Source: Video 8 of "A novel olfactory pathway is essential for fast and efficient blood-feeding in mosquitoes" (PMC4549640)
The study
The authors ask whether the stylet, the piercing part of the mosquito mouthpart, has a role in smell. They study candidate odorant receptors by anatomy, gene knockdown, feeding tests and expression in cultured insect cells.

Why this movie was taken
It is part of the cell-culture test of one receptor, AaOr49. Sf9 insect cells were transfected with AaOr49 and, according to the paper, the co-receptor AaOrco. They were loaded with the calcium dye Fluo-4 AM, which is brighter when calcium rises, and filmed on an inverted confocal microscope. Colours appear to be a false-colour intensity scale, dark purple low and yellow to red high; no key is given. Labels read "Or49 transfected SF9 cell" and "benzyl alcohol 10-2", probably the odorant at 10⁻² M (test odorants were dissolved in DMSO). Single panel. The methods give one image every 2 s, up to 100 images; playback speed, moment of odorant addition and scale are not given. It is unclear whether the field stays the same throughout.

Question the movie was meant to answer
Does calcium signal in these cells change when benzyl alcohol is applied, and if so, in which cells and how?

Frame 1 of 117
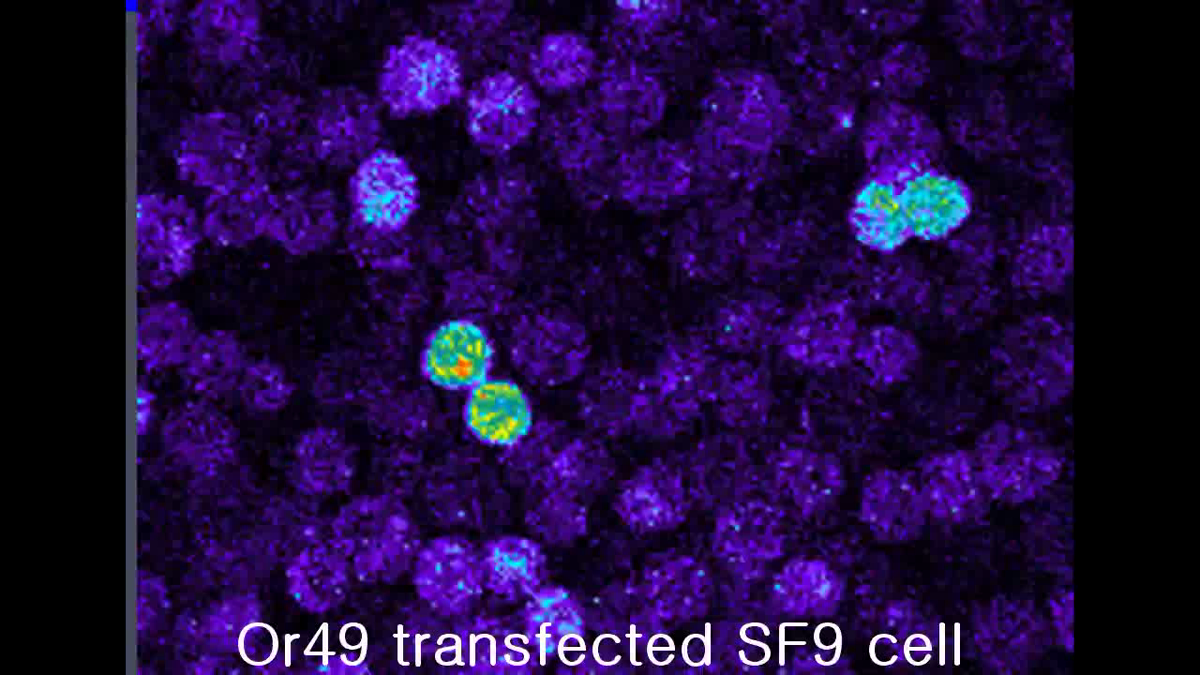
These Sf9 cells, an insect ovarian line, serve as hosts for a mosquito odorant receptor. If a cell makes both AaOr49 and AaOrco, the two should assemble in its membrane; in other insects such complexes are odorant-gated cation channels that let calcium in when a ligand binds. Fluo-4 in the cytoplasm reports that rise by brightening. Transfection normally reaches only some cells, so the experiment asks whether benzyl alcohol raises calcium, and whether it does so in a subset or everywhere.

The culture now looks mostly at rest: the label names only the receptor, so this is probably before the odorant, and most of the rounded, crowded cells hold a low Fluo-4 signal. A few stand apart. Two touching cells left of centre are the brightest, one with a local hot spot, a pair near the upper right is moderately bright, and several others sit just above the background. The touching pairs may be recently divided sisters, which would share history and dye load. Because Fluo-4 intensity also depends on dye uptake and cell thickness, and damaged cells can hold high calcium, these bright cells cannot be read as receptor-expressing or responding. What will count is each cell's change from this baseline.

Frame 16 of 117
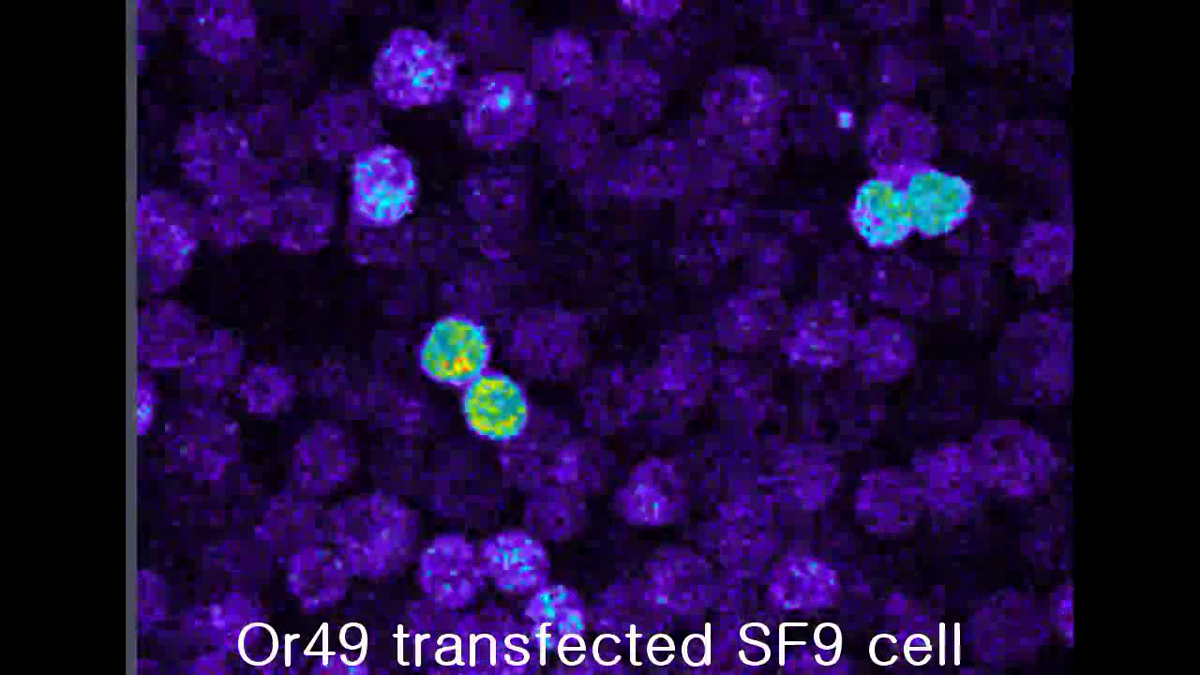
The culture stays at rest: no cell shows a sustained rise or fall in Fluo-4 signal, and the label still names only the receptor. The speckle inside dim cells changes from frame to frame without a trend, which is noise rather than calcium release.

The steadiness is informative. The two brightest touching cells, the pair at upper right and the handful of intermediate cells all keep their rank, and the hot spot in the upper cell of the brightest pair stays near the same edge. A spontaneous calcium spike would be expected to rise and decay, so their brightness is more likely a standing difference: heavier dye loading, dye trapped in a compartment at the hot spot, or chronically raised calcium. Leak through unstimulated receptor–AaOrco channels could also hold calcium up, and this movie cannot separate these. The quiet baseline means that a later abrupt rise would stand out from spontaneous activity.

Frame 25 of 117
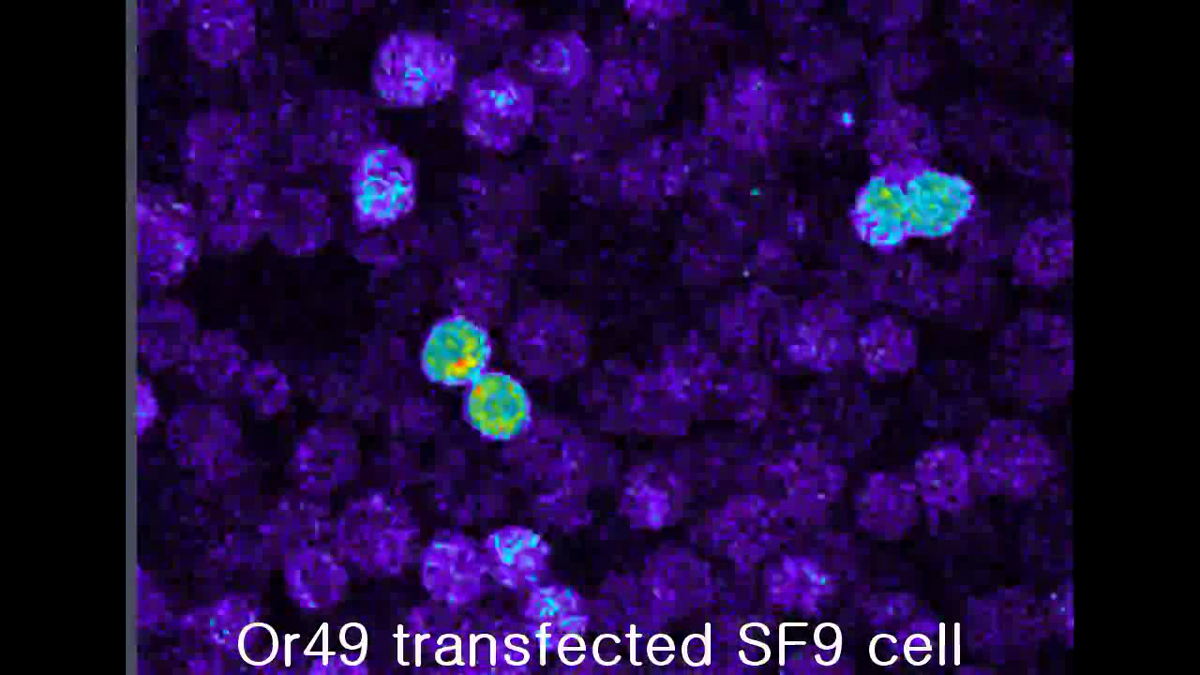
The culture is still at rest: no cell begins a lasting calcium rise, and the label still names only the receptor. The small bright flecks that come and go in the two touching pairs, including the upper-right one, are no larger than the flicker between neighbouring frames, so they are not an early response.

The longer baseline adds two things. The hot spot in the upper cell of the brightest pair persists beside its neighbour; a brief release of free calcium would normally spread and be pumped away within seconds, so dye held in an organelle is the likelier source, though a steady local leak is possible. The bright cells also show no clear fading, which argues against rapid bleaching or dye loss, and no signal spreads from them into the dim cells they touch. Each cell therefore still serves as its own stable reference for the odorant test.

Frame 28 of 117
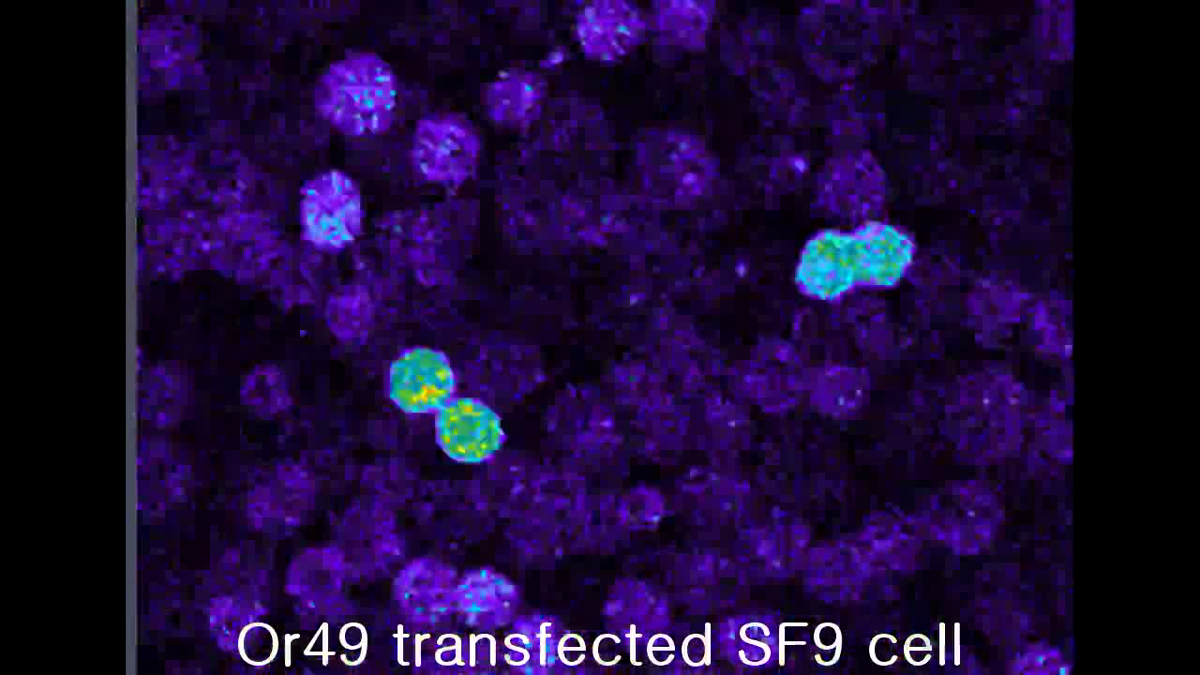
The culture has been mechanically disturbed, but no cell shows a calcium response. Over these three frames most recognisable cells shift down and to the left, and the two upper groups move farther than the brightest pair. That uneven shift is hard to explain by stage movement alone. Sf9 cells adhere loosely, so flow from added liquid probably pushed the layer; it could be the odorant going in, but the label still names only the receptor.

Both bright pairs travel intact, so their partners are held together, in keeping with recent sisters or simple adhesion. The hot spot moves with its cell and stays on the side facing its partner, which places its source inside that cell.

Fluo-4 does not rise with the disturbance; several intermediate cells look slightly dimmer, possibly from a small focus change. The push itself therefore triggers no obvious calcium entry so far, but later changes must be judged by following each cell, not a fixed position.

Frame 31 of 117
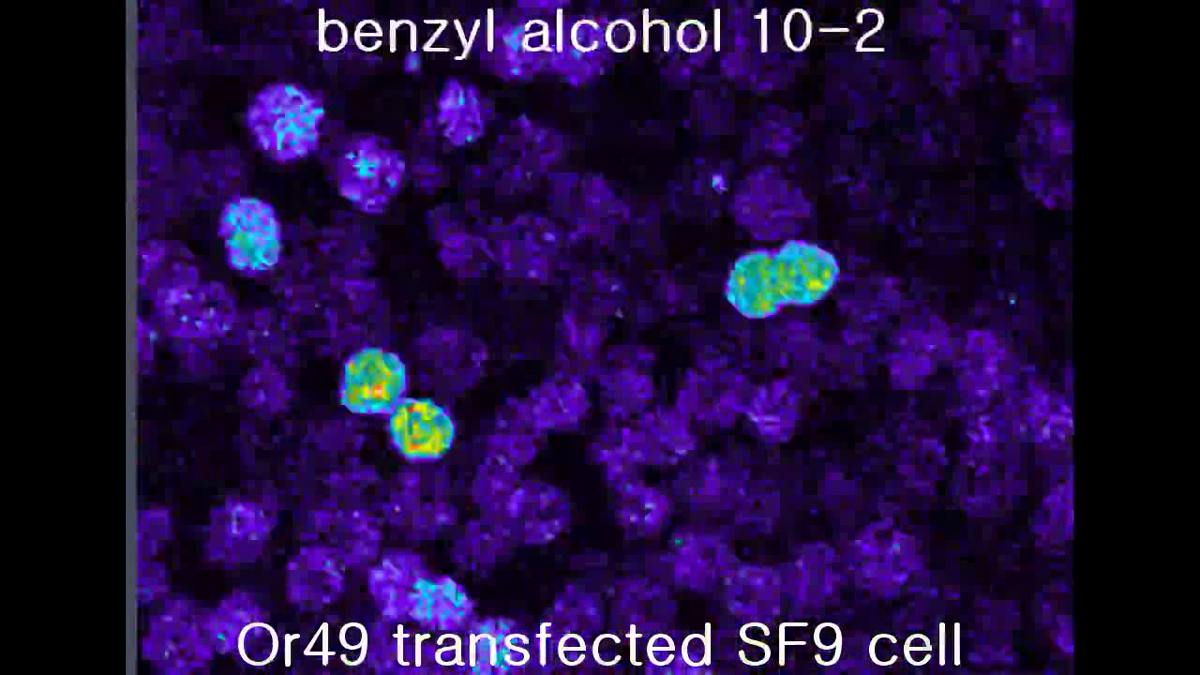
The label now names benzyl alcohol, and the first coordinated Fluo-4 rise comes in the same single step as a second large displacement of the cells. The moderately bright cells gain most: the far-left cell brightens by about a third, its upper neighbour slightly less, and both partners of the upper-right pair by about a fifth. The brightest pair gains only about a tenth, part of which merely makes good the small dip during the first push, and its two cells are now nearly equal. Most dim cells gain little.

This could be early calcium entry through AaOr49–AaOrco channels, or release from internal stores. A focus change could add to it, because many dim cells look crisper against slightly darker gaps. But refocusing alone would be expected to lift the most dye-rich cells at least as much as the others, and they gain least, so some real calcium rise is likely. Solvent or mechanical effects also remain possible, so a rise that continues once the cells settle would be stronger evidence.

The upper groups again slide farther than the brightest pair, while a few dim cells seem to stay put. That supports liquid pushing loosely attached cells, and makes odorant delivery the likely cause of the earlier disturbance too.

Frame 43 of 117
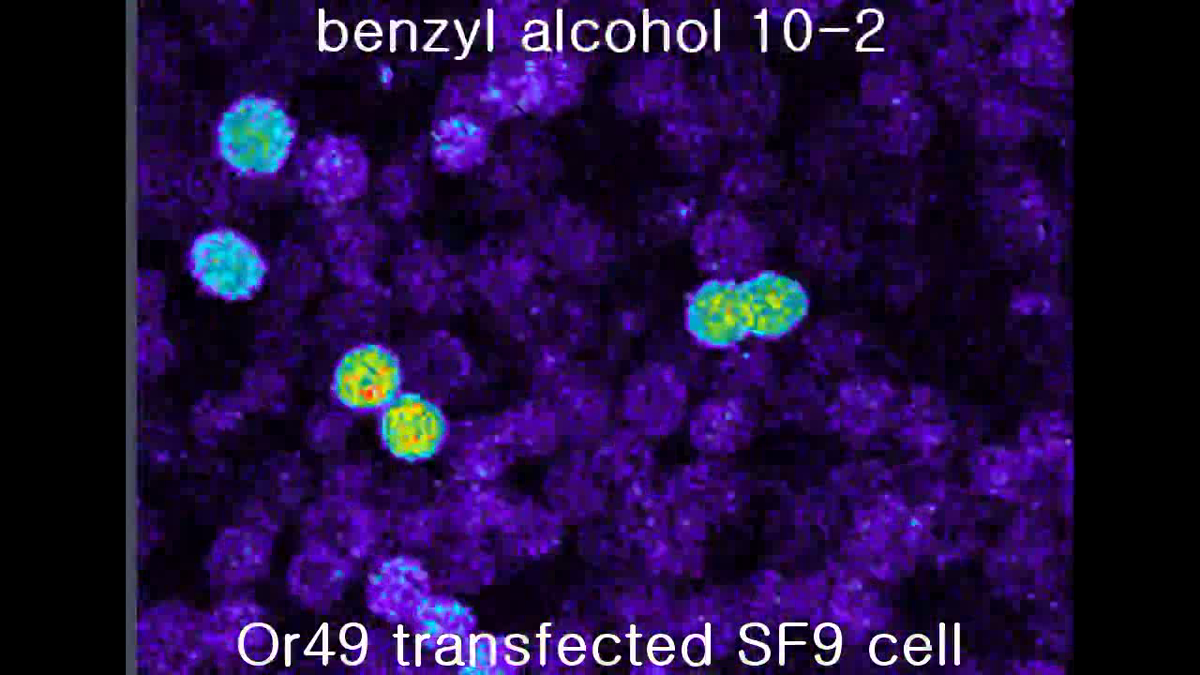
Calcium is now probably rising in individual cells at different times, rather than across the whole culture. The cell at far left fills in first, its patchy Fluo-4 signal becoming even and then levelling off. The cell above it stays patchy until a late, abrupt step, when its whole body brightens. The two bright pairs stay high, with at most modest gains.

Meanwhile the cell beside the late responder loses its bright patches, and most dim cells gain nothing. Some of the patchy brightening noted when the label changed was therefore not a lasting response.

A late rise in one cell but not its neighbour is hard to explain by a common focus shift. It fits benzyl alcohol opening AaOr49–AaOrco channels in a transfected subset, with differences in expression or local odorant arrival setting the delay. Store release remains possible, and no marker shows expression. The cells still drift, and the far-left cell's outline becomes rounder, so turning or a changed optical section could contribute to its gain.

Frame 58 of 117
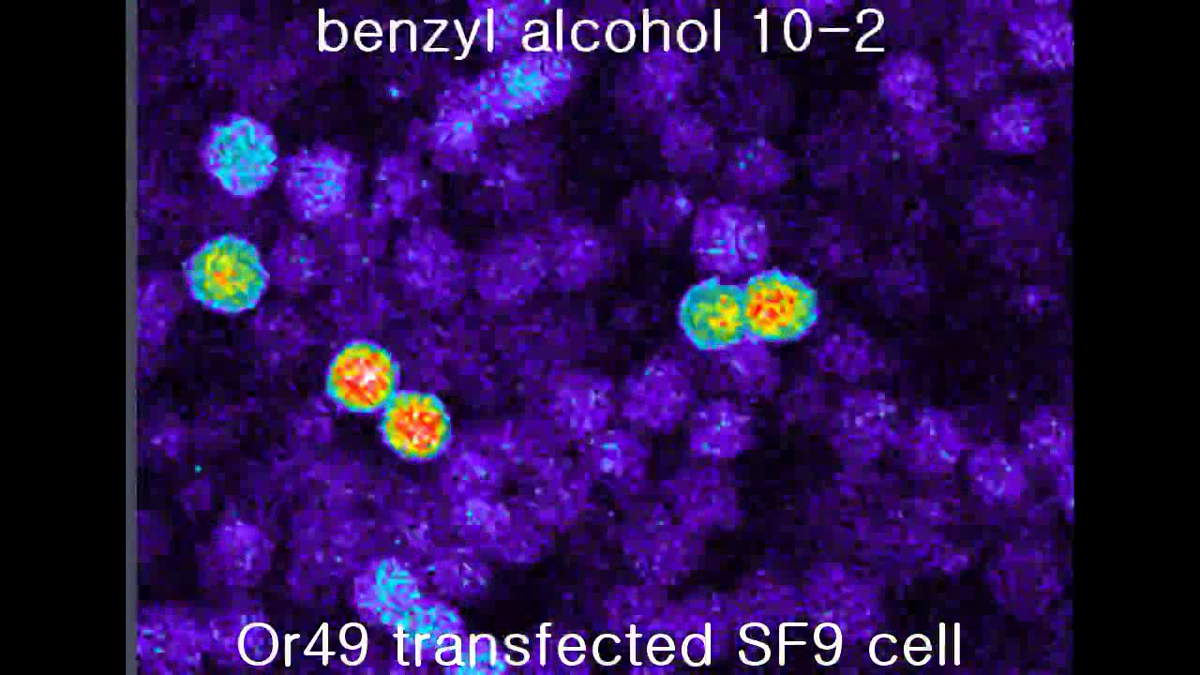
Calcium is now probably climbing steadily in a few bright cells, while a much smaller rise spreads through the dim cells. From about midway through the interval, both cells of the brightest pair gain Fluo-4 signal, the hot spot being lost in a broad, high interior. The far-left cell climbs too, so its earlier levelling off was only a pause. In the upper-right pair, the right partner far outgains the left, so touching cells do not simply share their calcium. The late responder above the far-left cell instead fades from its peak, as if pumps are clearing calcium, or it is leaving focus.

The dim cells, steady until now, also start to brighten, many by roughly half, including the one touching the upper-right pair. That is little on the display but, in proportion, at least as much as the bright cells gain. The gaps between cells brighten as well. Refocusing may add to the cells' gain, since many look sharper, but sharpening alone should darken the gaps; dye reaching the medium or haze from out-of-focus cells could lighten them.

Sustained entry through AaOr49–AaOrco channels fits the strong risers. A rise shared by nearly every cell would need very broad expression, so a general effect of benzyl alcohol or solvent gains weight.

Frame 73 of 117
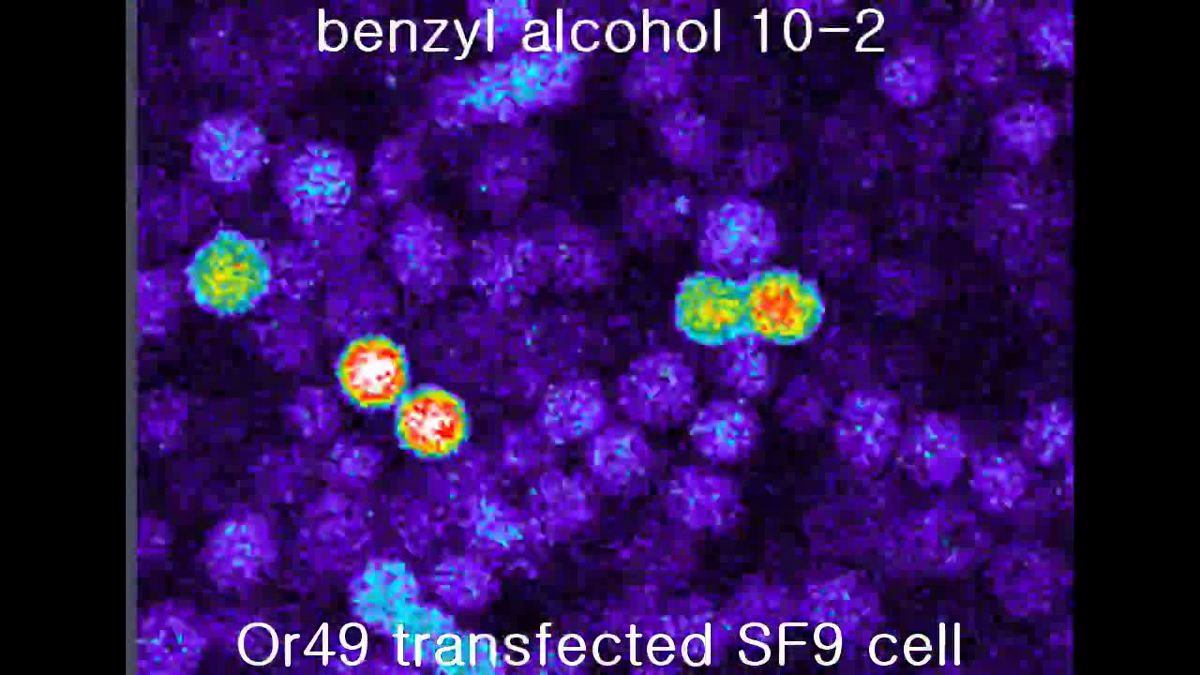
Calcium is now probably following separate courses in different cells, above a low rise shared by the culture. Both cells of the brightest pair keep gaining Fluo-4 signal, the upper one ahead, until their centres reach the top of the display, which may hide any further rise. The far-left cell and the upper-right pair stay high with little net change, as expected if calcium entry and removal have come close to balance. The late responder fades gradually to near its dim neighbour's level. Its outline remains recognisable, which makes calcium clearance by pumps more likely than simple loss of focus, though gradual dye leakage would look the same.

The dim cells continue to brighten, many reaching about twice their earlier signal, and the cell above the upper-right pair rises further still. The gaps brighten too, so some of this is haze or dye in the medium, and many cells look crisper, so focus is still changing. Even so, a rise in nearly all cells is more readily explained by chemical or solvent action than by receptor in a small transfected subset.

The long-lived bright cells also widen slightly, and the upper-right partners' centres move apart. Swelling would fit a stressed membrane, but settling or a changed optical section could do the same. The central peak need not mark a calcium source, because a round cell is thickest there.

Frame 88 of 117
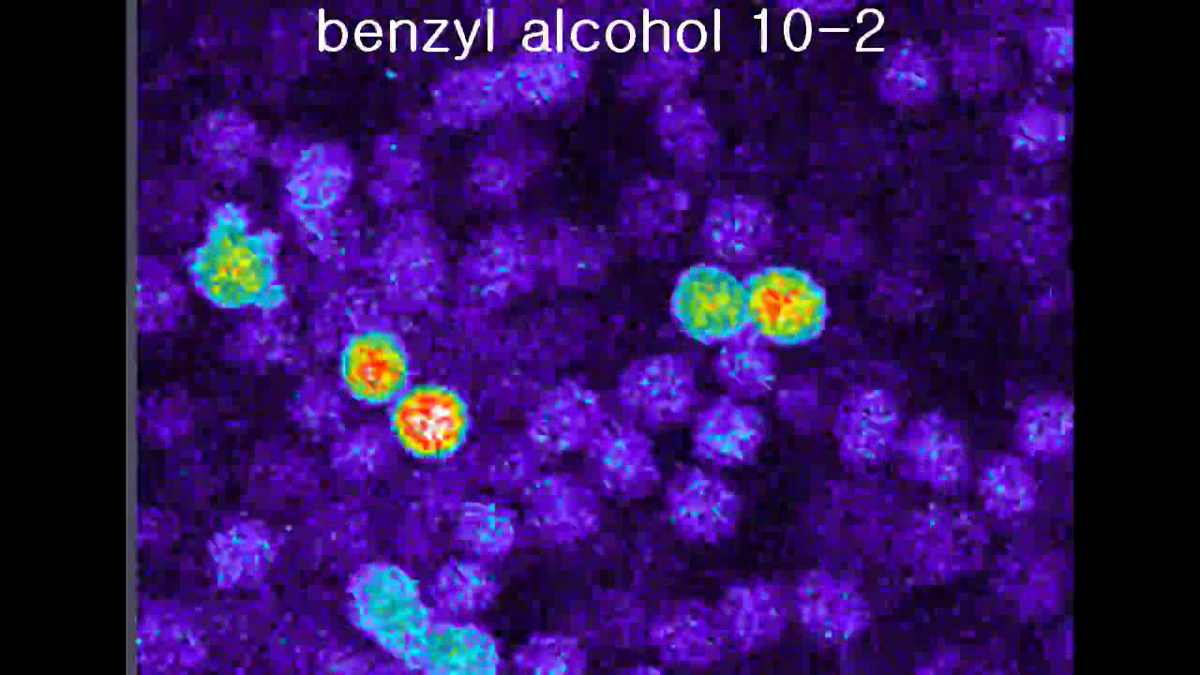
The far-left cell is now probably blebbing, a sign of stress as well as raised calcium. A small bulge appears on its upper edge early in the interval, then lobes grow there and along the side facing its neighbours while the body stays bright. Blebs form where membrane detaches from the actin cortex and internal pressure pushes it out. High calcium can promote this, but benzyl alcohol is also a known membrane fluidiser (PMC10547480), so chemical injury gains weight as an explanation. The lobes contain Fluo-4 and the body keeps its signal, so the cell has not visibly burst.

The upper cell of the brightest pair falls from its plateau, gradually at first and then clearly, while its partner stays near the display ceiling. Pumps overtaking calcium entry would explain this, but the cell's outline also shrinks slightly, so lost focus or early dye leakage may contribute.

The late responder sinks below its own resting brightness, and the cell above the upper-right pair and a cluster near the top also fade. Pumping alone should return a cell to rest, not below it, so the late responder is probably losing dye or leaving the focal plane. The culture-wide rise has levelled off: most dim cells in the lower half hold the gain, and the gaps stay hazy. The upper-right pair eases slightly but keeps its ranking.

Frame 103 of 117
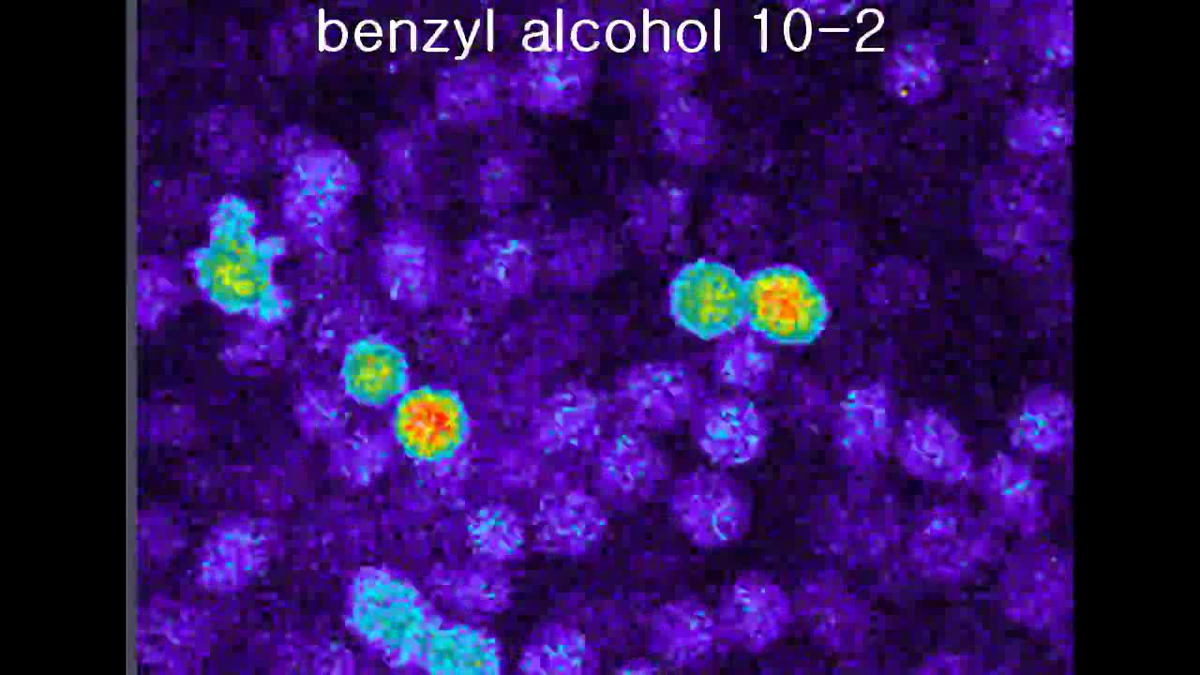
Fluo-4 signal is now falling in both cells of the brightest pair, one after the other, probably as calcium is cleared. The upper cell, which led the climb, keeps losing signal throughout the interval until it is close to its resting level; its partner holds near the display ceiling until late, then drops clearly by the end, although saturation may have hidden an earlier start. The upper cell's outline shrinks only slightly and nearby dim cells stay crisp, so lost focus explains this less well than pumps outpacing calcium entry. Entry could slow through channel desensitisation or odorant dilution. Bleaching alone should not produce such staggered declines.

Dye leaking through damaged membrane is a serious alternative, because the late responder above the far-left cell almost disappears, at less than half its resting brightness, and the cell above the upper-right pair fades nearly to background. Detachment from the focal plane could also remove them.

The far-left cell's lobes lengthen, the top one narrowing at its base, while its body dims slightly. No lobe visibly retracts, so its blebbing looks more like continuing injury than quick recovery. The upper-right pair eases only a little, so cells still differ in calcium handling or in how well they keep their dye.

